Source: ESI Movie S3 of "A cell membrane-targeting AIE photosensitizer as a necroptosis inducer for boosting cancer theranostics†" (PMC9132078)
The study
The authors made a red to near-infrared fluorescent photosensitizer, TBMPEI, a dye that produces reactive oxygen species when lit. It carries a positive charge and was designed to bind the cell membrane. They test it in cultured cancer cells and tumour-bearing mice for imaging and light-triggered therapy.

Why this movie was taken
To watch treated cells in real time during illumination. Live 4T1 mouse breast cancer cells were stained with TBMPEI (10 µM) and scanned by confocal microscopy; the 488 nm laser served as the treatment light. Red is presumably TBMPEI fluorescence (collected at 600–700 nm elsewhere in the paper). The nuclear dye Hoechst 33342 was also used in this experiment, but no blue signal is seen in the two frames checked. Single panel. The paper gives about 60 loops in about 6 min; this file has 100 frames, so its frame interval is uncertain. No clock or scale bar is seen.

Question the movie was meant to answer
Do cell shape and the distribution of the dye change during continuous illumination, and if so how?

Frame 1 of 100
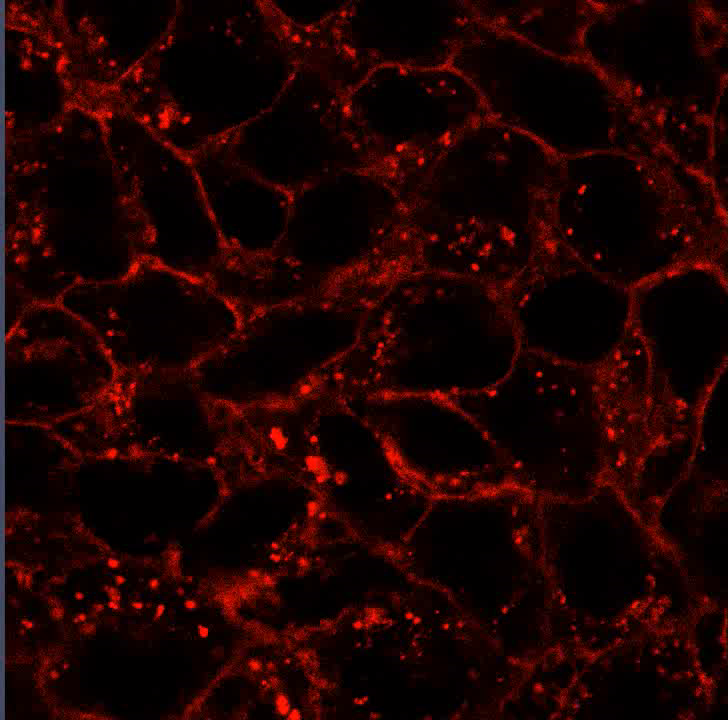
These 4T1 mouse breast cancer cells form a crowded sheet, each cell enclosed by a plasma membrane, a lipid bilayer about 5 nm thick that keeps ions and water in balance and is held in shape by the actin cortex beneath it. TBMPEI, being positively charged and lipid-loving, probably settles into this bilayer, drawn by its negatively charged inside and surface. Under the 488 nm laser the dye should pass energy to oxygen and make short-lived reactive species that act close to where they form, so its location decides which structures are oxidised first. The experiment asks whether that damage changes cell shape and moves the dye.

At the start the cells look intact: TBMPEI traces continuous, smoothly curved borders between closely packed neighbours, and no blebs are evident. Broader, hazier bands are probably membranes cut obliquely or overlapping cell edges. The dye is not only at the surface, because bright puncta cluster inside many cells, most likely endosomes or lysosomes that took in labelled membrane, though dye aggregates are possible for the largest clumps. Most big, smooth dark interiors are nuclei that exclude the dye: companion recordings of the same field show a Hoechst-stained nucleus in nearly all of them. The darkest one, in the lower left of the sheet, has no nucleus and no texture in transmitted light, so it is a cell-free gap.

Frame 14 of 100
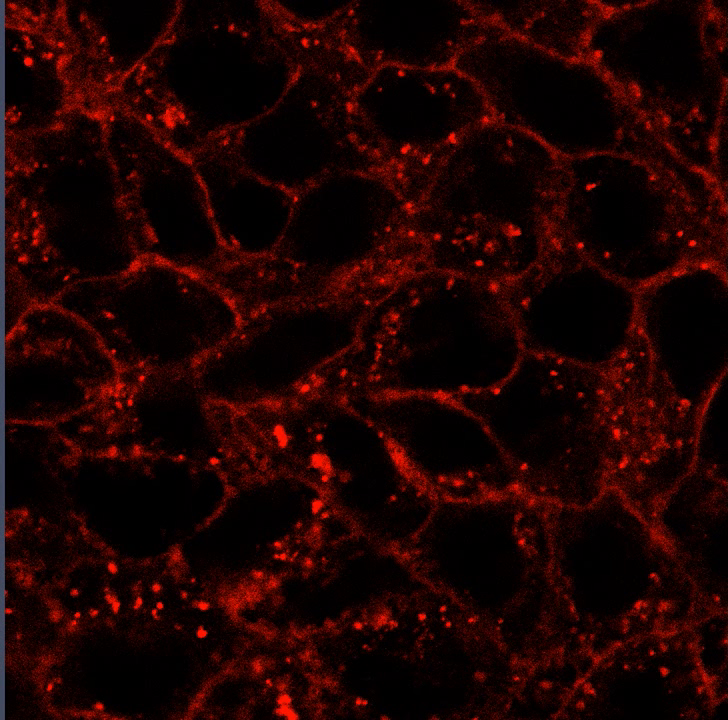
The cells are still holding their shape under the scanning laser, and the TBMPEI signal has risen slightly, by about 8% over the field. Borders still meet at the same junctions and no clear blebs have formed, so the actin cortex and the cells' water balance are probably still coping. The faint haze in the cytoplasm has grown most, by roughly 10–15%, while borders and puncta as a whole are slightly brighter, although some thick border bands have dimmed and softened. Because membranes gained rather than lost signal overall, this is not clear transfer of dye from the plasma membrane inward. Continued uptake, brighter emission from the dye in its surroundings or a small focus shift could each explain it, and compression in the first frames may have hidden faint signal.

The haze stops at the smooth outlines of the Hoechst-stained nuclei, which still exclude the dye, and the cell-free gap stays empty. Most puncta persist with only small shifts, so the labelled vesicles show no widespread rupture.

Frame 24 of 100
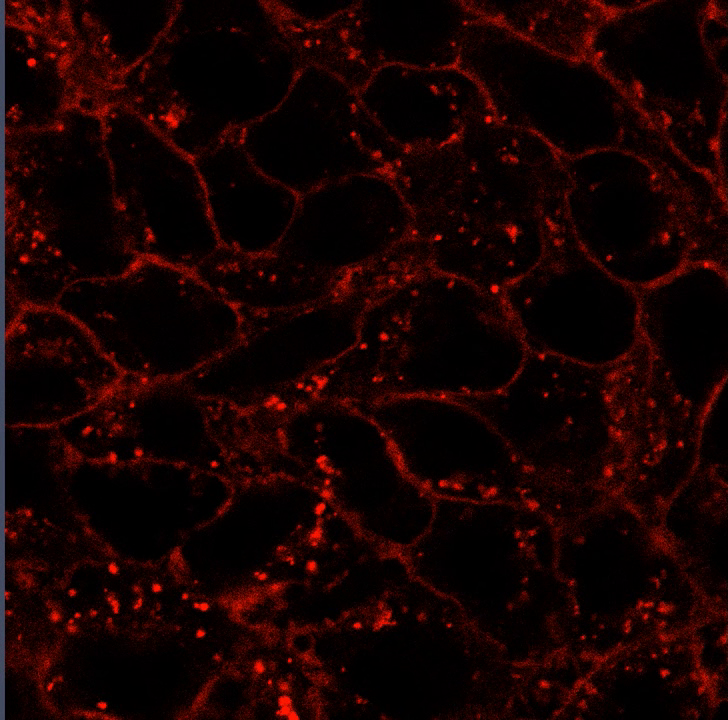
The cells still keep their junctions and neighbours, but the optical section now passes through them at a different level, probably because the cells are swelling and rising, the focus is drifting, or both. Several thick, hazy borders have gradually resolved into thin, continuous lines, as expected where membranes stand more upright. Hoechst shows many nuclei cut across a narrower part, while some dye-poor interiors look broader and rounder, so more cytoplasm now surrounds the nuclei in the section. Oxidised membranes can leak ions, drawing water in, so early swelling is plausible, but a change of plane alone could look similar.

The cytoplasmic haze has fallen rather than grown, below its level at the start, which again argues against steady movement of dye inward. Two large clumps between central cells have faded or shrunk and nearby puncta have rearranged; without a local burst of diffuse dye, movement out of the section or bleaching is likelier than vesicle rupture.

The first bleb is probably forming at the cell-free gap. The cell above it pushes a small rounded bulge into the open space, faintly edged by TBMPEI and clearer in transmitted light. A small dark, dye-edged profile has also appeared among the lowest cells. Nuclei still exclude the dye.

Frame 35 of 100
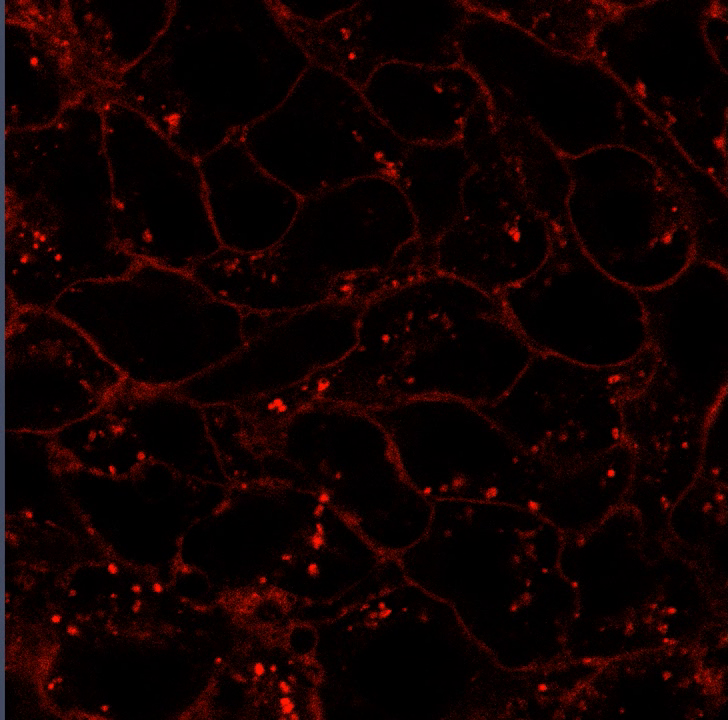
The cells are probably continuing to round up and swell. Their outlines are growing gradually smoother and more bowed, and a few on the right have widened slightly, while the sheet keeps its neighbours and most junctions. Thin contacts have emerged from hazy zones between central and lower cells, so these are probably existing membranes entering the section more upright, not new borders. Nuclear profiles keep narrowing and a few are leaving the section, so a shifting plane or rising cells still contributes to much of this.

TBMPEI haze has thinned again, by over 40%, and borders have dimmed by about a quarter, which gives no sign of dye flooding the cytoplasm. The haze falls faster than the borders, so bleaching alone is unlikely; fewer obliquely cut membranes in the section probably add to it. Part of a vesicle chain faded without a diffuse burst.

The bleb in the cell-free gap is now a rounded, dye-edged pocket, and free space is where a bleb is easiest to recognise. Small dark profiles edged by dye also stand out among the lower cells and along a left-central border, and the one near the bottom has enlarged. These could be blebs, vacuoles or cell tips. Hoechst shows that many dark interiors now hold dye-poor cytoplasm beside the nucleus.

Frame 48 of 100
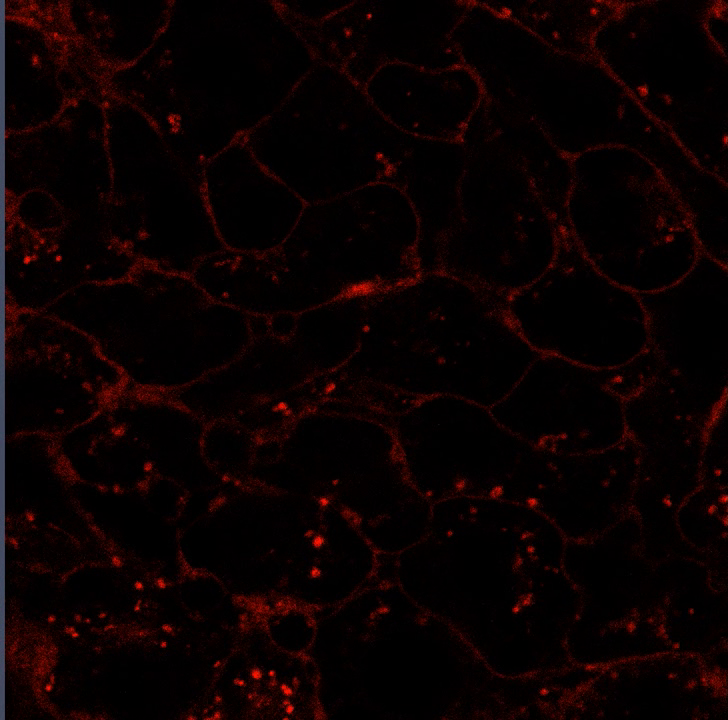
The cells are probably now blebbing: rounded, dye-edged bulges have formed and grown at several borders, while most surrounding junctions hold their positions. The clearest bulged into the cell-free gap, reached full size near frame 40 and is already shrinking and crumpling. In the lower left-central sheet, a nearly straight border has bowed into a rounded pocket; others have appeared on a left-central border, beside a lower junction and at the left edge. The cell above the gap also bulges into or over it, and the open area shrinks by more than half. A rising section through tapering cells should widen a gap, so this favours real swelling or spreading.

In other cells, blebs form when the membrane peels from a weakened actin cortex and internal pressure pushes cytosol outward. Membrane oxidation and water entry could cause this here. The profile near the bottom behaved differently: it became half as wide again mostly in one step, around frames 40–42, when the wall separating it from a smaller dark compartment opened. That suggests fusion of vacuoles in dye-rich cytoplasm, or two lobes of one compartment joining in the section.

Most borders and many puncta have dimmed, while one central contact has brightened slightly, perhaps where membrane is folding or crowding into the section. No dye floods the cell interiors.

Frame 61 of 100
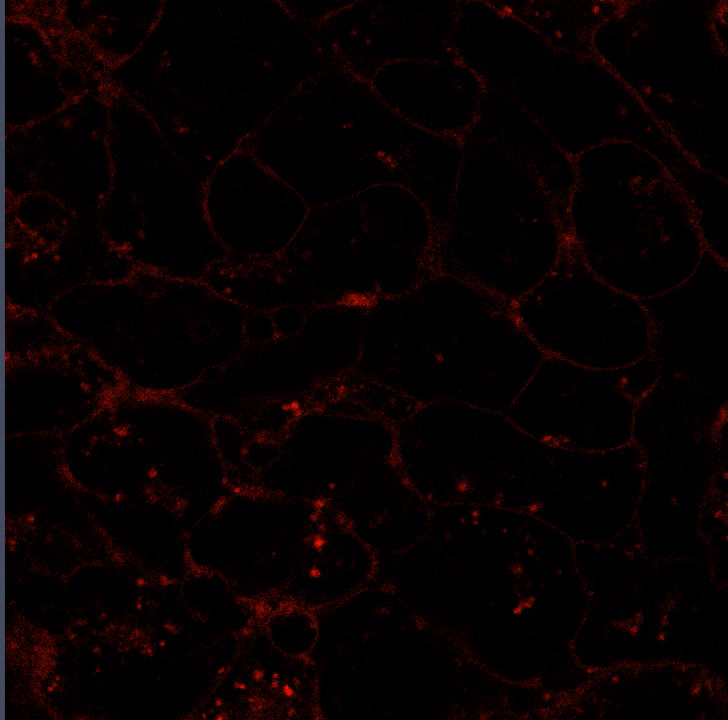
The cells are probably still swelling and pushing on one another, but the blebs now divide into those that collapse and those that persist. The bleb in the cell-free gap has crumpled into a small dye-rich patch, and the gap itself keeps narrowing as the cell above bulges into or over it. The rounded left-central pocket was lost quickly, within about three frames around frame 52: its bowed wall was replaced by a straight one as the adjoining cell pressed forward. It may have retracted or burst, or been squeezed flat by that neighbour; a plane change is also possible.

Along the central border, the small dark profile and a fainter neighbour have become two clear, slightly larger compartments side by side, each edged with TBMPEI. The larger compartment near the bottom has barely widened, and the one beside the lower junction has nearly stopped growing. At the left edge, a second small ring is forming beneath the first, among labelled vesicles. Several nuclei have left the section while their cells' borders remain, so the section now passes above them.

TBMPEI has dimmed by about a quarter at both membranes and puncta. A similar loss in both fits bleaching, though dye loss to the medium cannot be excluded. The bright central contact has shortened, and cell interiors remain dark.

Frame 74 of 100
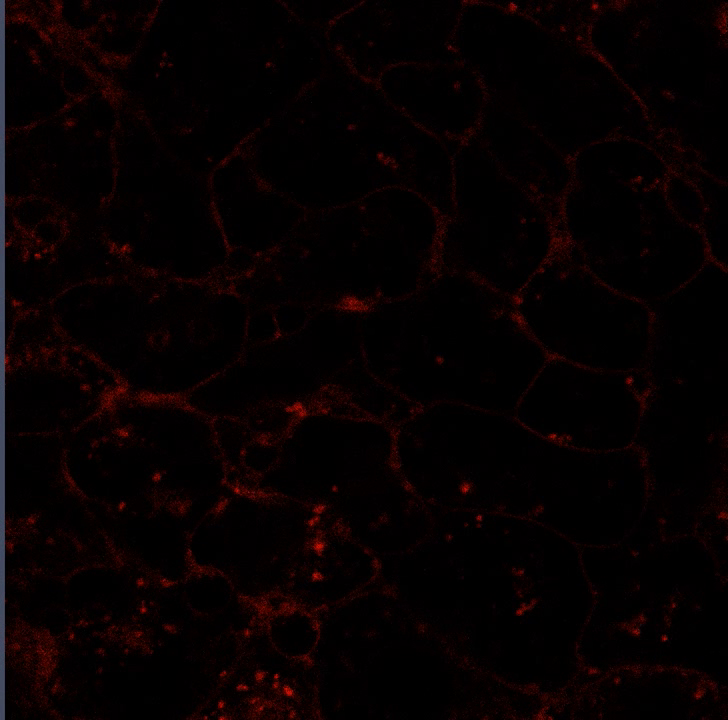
The cells are probably still swelling or rising, but their blebs no longer share one course. At the right, a new oval compartment edged with TBMPEI has appeared from about frame 67 against the border of a large rounded cell, either a fresh bleb or a neighbouring lobe pressed into the section. The paired compartments on the central border persist with fainter outlines. The larger compartment near the bottom, bleb or vacuole, has barely changed, so its growth has probably stalled, and its neighbour by the lower junction has stalled too. At the left edge, the older ring is fading while the newer one beneath it sharpens. A tiny bulge on the left-central border disappeared early and left a straight contact. That could be retraction, which would require some working actin cortex, or flattening as neighbours push together.

Elsewhere, one formerly oval cell has a straighter side and a nearly vanished opposite wall, while a short central contact has extended into a smooth curve. Gradual cell deformation and a shifting optical section probably both contribute. TBMPEI fades more slowly than before, most vesicle clusters hold their places and no interior fills with dye, so these frames give no sign of wholesale membrane collapse.

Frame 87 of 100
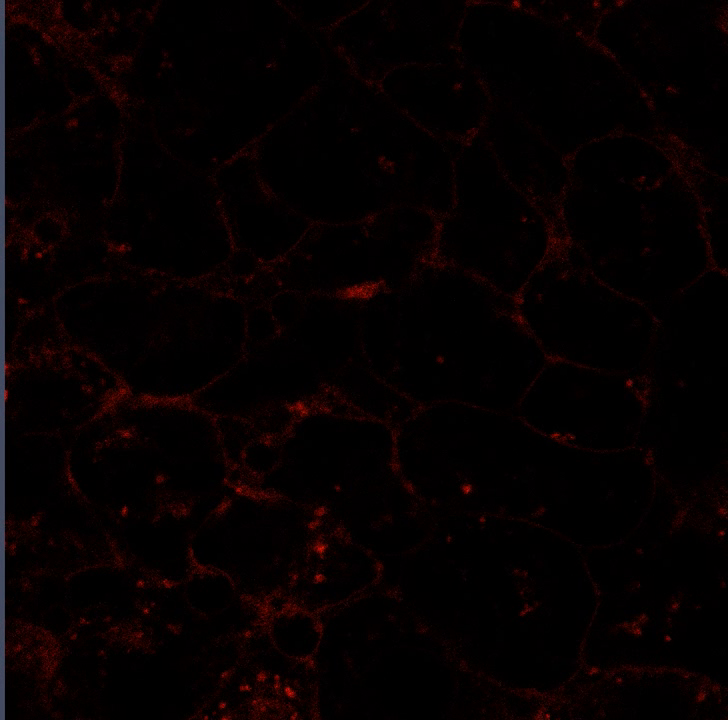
The cells are probably still under pressure and pushing against one another. The upper central cell has rounded out: its lower wall, which had been pushed up by the cell beneath, flattened and now bows down into that cell. The bright contact below shifted and lengthened early, then held, perhaps where membranes fold or overlap as the contact tilts.

Some blebs and lobes remain unstable. The oval compartment beside the large rounded right-hand cell became rounder and wider until about frame 81, then disappeared from one frame to the next, leaving a thicker, hazier border. Such a sudden loss fits a bleb bursting or being released and pulled flat better than slow cortex-driven retraction, but an abrupt tilt out of the section cannot be excluded. A small rounded profile has become clearer at the left-central junction, while the right member of the central pair has become smaller and rounder. The older ring at the left edge has faded, leaving the newer one. The larger compartment near the bottom and the one by the lower junction still barely change, supporting stalled growth.

TBMPEI dims only slightly at membranes, and puncta hardly change. Most vesicle clusters stay put and interiors remain dark, so widespread dye entry is still not seen.

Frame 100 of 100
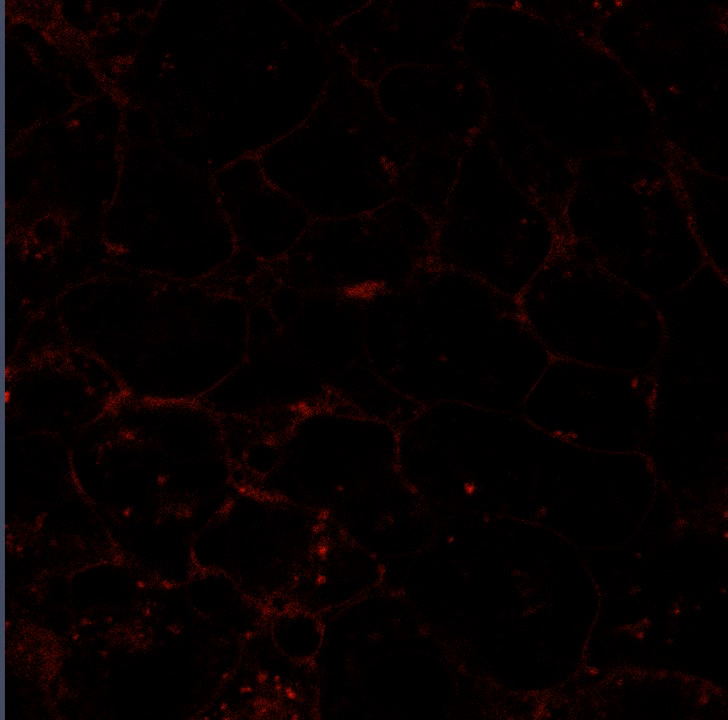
The cells are now deforming more slowly as the movie ends, although neighbours still push locally on one another. The large rounded right-hand cell lost its domed top early in the interval: the wall moved inward, flattened and then stayed faint, while its outer side straightened. The cell below gradually bulged outward, turning an angular corner into a smooth curve. Shifting pressure between neighbours could explain both, though a tilting membrane or changing section may contribute. Nuclear profiles are steady in total area and most contacts hold their places, so any swelling or rise through the section has probably nearly levelled off.

Most remaining compartments persist. The small rounded profile at the left-central junction keeps its size, as do those near the bottom, by the lower junction and between the lower central cells. The central pair is fainter and its left member is less complete, but the right one is still outlined. Lasting compartments with no retraction suggest that a contractile cortex has not reformed beneath them, or that some are vacuoles.

TBMPEI still marks borders and vesicle clusters, with little further dimming and no flooding of dark interiors. The movie therefore shows uneven deformation and blebbing with overall dimming, rather than large-scale dye transfer inward. Without a death marker or a matched unlit or undyed control, it cannot show that cells died or that photo-oxidation caused these changes.

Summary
These 4T1 cells balance internal pressure against the plasma membrane, its actin cortex and crowded neighbours. TBMPEI probably sits mainly in that membrane and in internalised vesicles, where light should make it oxidise nearby lipids and proteins. Times are frame numbers; at the paper's 60 loops in 6 min, 100 frames would last about 10 min, but the interval is uncertain.

At frame 1 the cells are closely packed, with labelled borders, vesicle clusters and dark interiors, most of which hold a Hoechst-stained nucleus in companion recordings of this field; the darkest is a cell-free gap. The dye signal rises slightly to about frame 13, then falls. From frame 24 a bleb enters the gap, borders look thinner and more bowed, and nuclear profiles shrink or leave the section. By frame 48 rounded, dye-edged bulges have appeared at several contacts, and the gap narrows as its neighbour bulges into or over it. Their fates then diverge: the gap bleb crumples, a left-central pocket flattens within a few frames and a right-hand compartment vanishes between frames 81 and 82, while several others stall and persist to the end. Shape change slows in the last quarter. Much of the sheet's arrangement survives, and interiors do not fill with dye.

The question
The movie answers the question partly. Cell shape clearly changes during illumination: contacts bow and shift, bulges form between frames 24 and 48, and some persist to frame 100. Swelling is likely, because the gap narrows where a merely higher section through tapering cells should widen it. It remains unproven: one optical section gives no volume, and nuclei leaving the section mean the focus or the cells moved. In pancreatic cancer cells, another membrane-anchored photosensitizer caused swelling and large bubbles after 10 min of light, attributed there to pyroptosis (PMC9561775); this movie reports no death pathway.

The dye changes less in place than in strength. Between frames 14 and 100 membranes lose about three quarters of their signal and cytoplasmic haze about nine tenths, with no lasting spread into cytoplasm or nuclei. Bleaching probably contributes, but the unequal loss suggests that fewer obliquely cut membranes, or dye loss to the medium, also matter. A companion movie of another field, with nuclei and transmitted light but no visible dye, keeps its nuclear profiles nearly unchanged over 60 frames; its treatment is not stated in the file, so it cannot serve as a matched control. The movie cannot attribute the changes to photo-oxidation or show death.

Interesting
1. The compartment near the bottom enlarges in a step at frames 40–42, when the wall separating it from a smaller one opens, then stays the same size to frame 100. This may be vacuole fusion rather than a bleb; lobes of one compartment meeting in the section could look alike. Confidence is high for the step and persistence, low for cause. Z-stacks with labelled actin and an endosome marker would distinguish these.

2. One central contact brightens slightly by about frame 51 while most borders fade. It later dims too, but stays about twice as bright, relative to the rest of the field, as at frame 24. Membrane may be folding or overlapping there, or dye may be collecting between cells. I am fairly sure of the contrast, unsure of its cause. A second membrane dye, a labelled medium tracer and z-stacks could test this.

3. At the left edge, a dark ring among labelled vesicles forms near frame 36 and grows to about frame 56; a second forms beneath it near frame 60 and persists as the first fades. These may be swollen endosomes or lysosomes rather than blebs, which would suggest internal membranes are also damaged. Confidence is low. Co-imaging LAMP1, a lysosome marker, and galectin-3, a rupture reporter, with unlit and undyed controls would test it.

